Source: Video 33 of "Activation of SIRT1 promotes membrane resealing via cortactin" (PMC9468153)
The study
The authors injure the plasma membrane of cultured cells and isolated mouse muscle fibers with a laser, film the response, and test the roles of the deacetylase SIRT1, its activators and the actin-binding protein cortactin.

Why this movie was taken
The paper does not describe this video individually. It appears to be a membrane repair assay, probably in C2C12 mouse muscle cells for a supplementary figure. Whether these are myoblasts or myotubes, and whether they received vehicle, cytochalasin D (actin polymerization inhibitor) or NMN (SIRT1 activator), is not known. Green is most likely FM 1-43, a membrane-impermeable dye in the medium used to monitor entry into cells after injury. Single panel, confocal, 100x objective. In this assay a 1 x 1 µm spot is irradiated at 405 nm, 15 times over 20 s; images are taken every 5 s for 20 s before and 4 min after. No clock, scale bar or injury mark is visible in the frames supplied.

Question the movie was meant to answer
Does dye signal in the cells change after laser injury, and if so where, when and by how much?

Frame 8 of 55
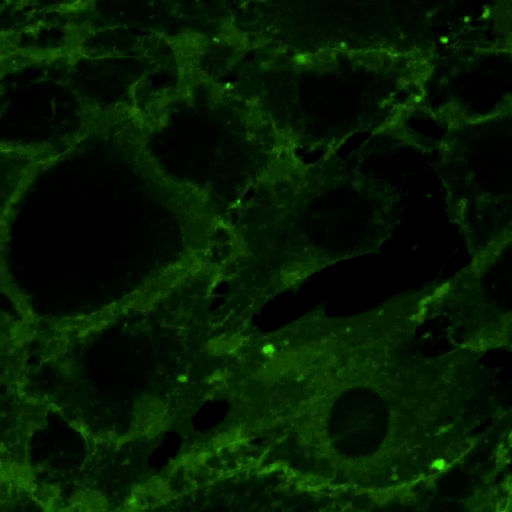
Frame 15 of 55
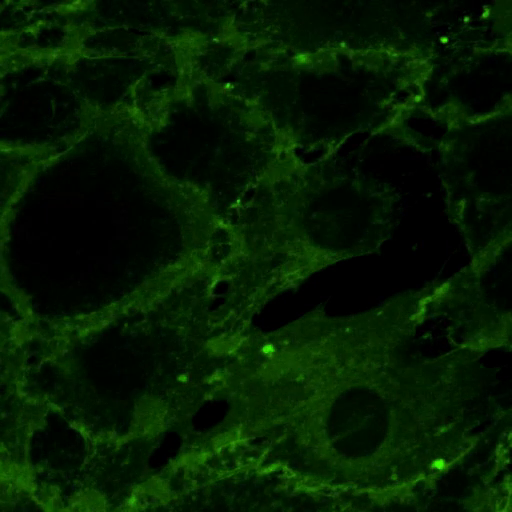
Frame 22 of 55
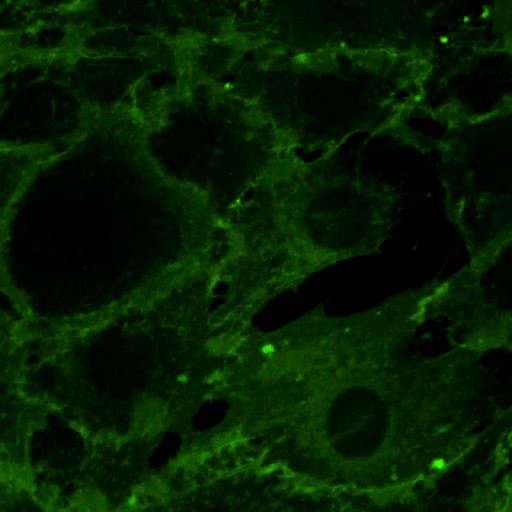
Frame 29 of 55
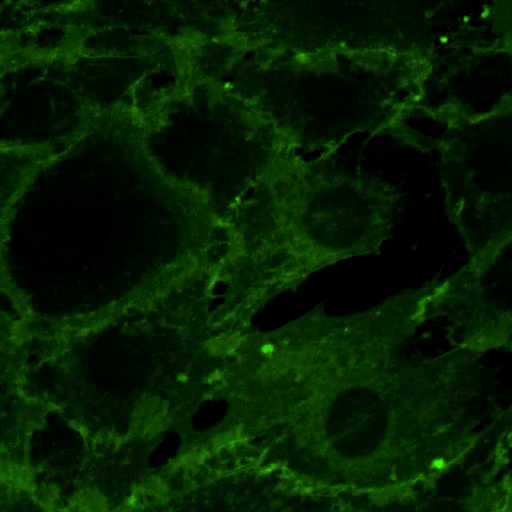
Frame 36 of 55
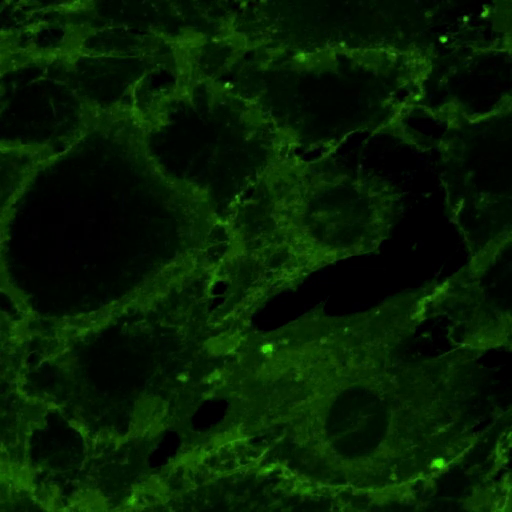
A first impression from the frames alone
A thin lamella far from the wound dims as dye entry begins, leaves a curved line, then partly recovers. Seen: the faint sheet darkens from about frame 6 while the rest of the cell brightens. A curved strand stands out by about frames 19 to 22, and some signal returns after about frame 43. Inference: a cell-wide signal such as calcium-triggered actomyosin contraction may withdraw or flatten a remote lamella, with slow respreading later. This is a whole-cell response at a site the dye had not yet reached. Loss from the focal plane could look the same.

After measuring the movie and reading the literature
Thin sheet fades as nearby cell is wounded
In one movie, as dye enters a laser-wounded muscle cell, a thin membrane sheet about 35 micrometres away fades in place and partly recovers, but whether the sheet moved, the focus shifted or the timing was chance could not be tested.

The cause could not be tested: there is no height stack, mock laser pulse, calcium or myosin signal, or uninjured recording. What follows is one sheet in one movie.

The fading is real. A thin membrane patch beyond the wounded myoblast's nucleus holds steady for five frames, then falls from the frame in which dye appears at the wound, losing about 63% by frame 25. It lies about 35 um away, by a scale inferred from Fig. S2b. Because the patch was picked for dimming, its depth is flattering.

Three parts of the first description need changing. The sheet does not visibly withdraw: its free edge shifts about 1 um while its signal falls about 70%, and all parts fade nearly together, whatever their distance from the wound. The curved strand is the sheet's existing border; it dims, is exposed as its flanks darken, and later brightens. Recovery begins near frame 26, not 43, and part of it is bright cytoplasm moving in from below.

Is it special to this sheet? In a matched test, 28 of 48 sheet blocks lost more than a fifth of their signal, against 18 of 319 similarly dim blocks elsewhere, which mostly brightened. That weakens a focus shift of the whole field. But three well-separated bystander sites also lost over 40%, one starting in frame 5 and one from frame 1, before dye was visible. Other movies also contain remote dimming, in 5 of 5, but none showed this deep fading with a strand, although margins were not traced there. In the muscle fibre, 636 of 1,444 far blocks dimmed and the typical far block recovered.

Ownership is also open: the authors' outline in Fig. S2b, which matches this movie, leaves the outer sheet outside the wounded cell.

I put a wound-triggered lifting or thinning at about 40%, a focus or axial shift at 35%, spontaneous lamella movement at 15% and dye effects at 10%. The claim that actomyosin contraction withdraws the sheet is not supported by anything measured.

The passages and figures read do not mention it; S2b shows only start and end. The nearest opened paper shows single cells contracting within a minute of calcium uncaging in Drosophila. What would be new is only a remote sheet fading in place at wounding, seen once. My searches found no such report, but they matched titles and abstracts only.

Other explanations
1. Focus or axial shift around the laser step, about 35%. For: three well-separated bystander sites fade too; far fibre blocks in Video 32 fall to 0.82 and recover; the image drifts about 1.6 px in plane. Against: a field-wide shift should hit most thin areas, yet 301 of 319 matched blocks did not lose 20%. A sheet lying at just the wrong height could still be an outlier.
2. Spontaneous ruffle or lamella cycling, about 15%. For: bystander patches fade at their own times. Against: coincident onset within one frame, but a single coincidence in a chosen region.
3. Bleaching or dye redistribution, about 10%. Against: most of the field brightens under the same light; no distance dependence. Dye drawn to the wound is not excluded.
Recovery: respreading, return to focus, dye arrival and cytoplasm entering the lower margin are not separable; the last clearly contributes.

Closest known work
Nearest opened: PMC6893293 (passages). UV uncaging of calcium contracts single Drosophila epithelial cells to about half their area within a minute. Same: fast cell-wide response to a local light stimulus. Differs: no wound; area shrinks, whereas here the sheet fades in place; calcium unmeasured here. Left as new: only one remote sheet fading at wounding, cause unknown.
PMC6594621 (passages): same group, same C2C12 FM1-43 laser assay; reports membrane shape at the wound; no remote sheet in passages read.
PMC11387490 (passages): actomyosin and septin reorganise in injured cells; no remote sheet fading in passages read.
PMC8509258 (review, passages): actin at wounds; no remote lamella response in passages read.
Not opened: PMC11378911 (Rho in retractions), PMC5390003 (fibroblast retraction via Ca2+ and RHO/ROCK).

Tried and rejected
Lateral retraction as the main form: edge moves ~1 um while signal falls ~70%. Wave across the sheet from the wound: r = -0.02. Global dimming: field mean rises from 24.3 to about 30. Repeated frames: none; one larger step between frames 30 and 31 is probably a codec refresh. In-plane drift as cause: 0.15 px locally at frame 7. Newly formed strand: it is the existing border. Optical flow: unreliable near the dye front, not used. Focus shift over the whole field: weakened by the matched test, not excluded.

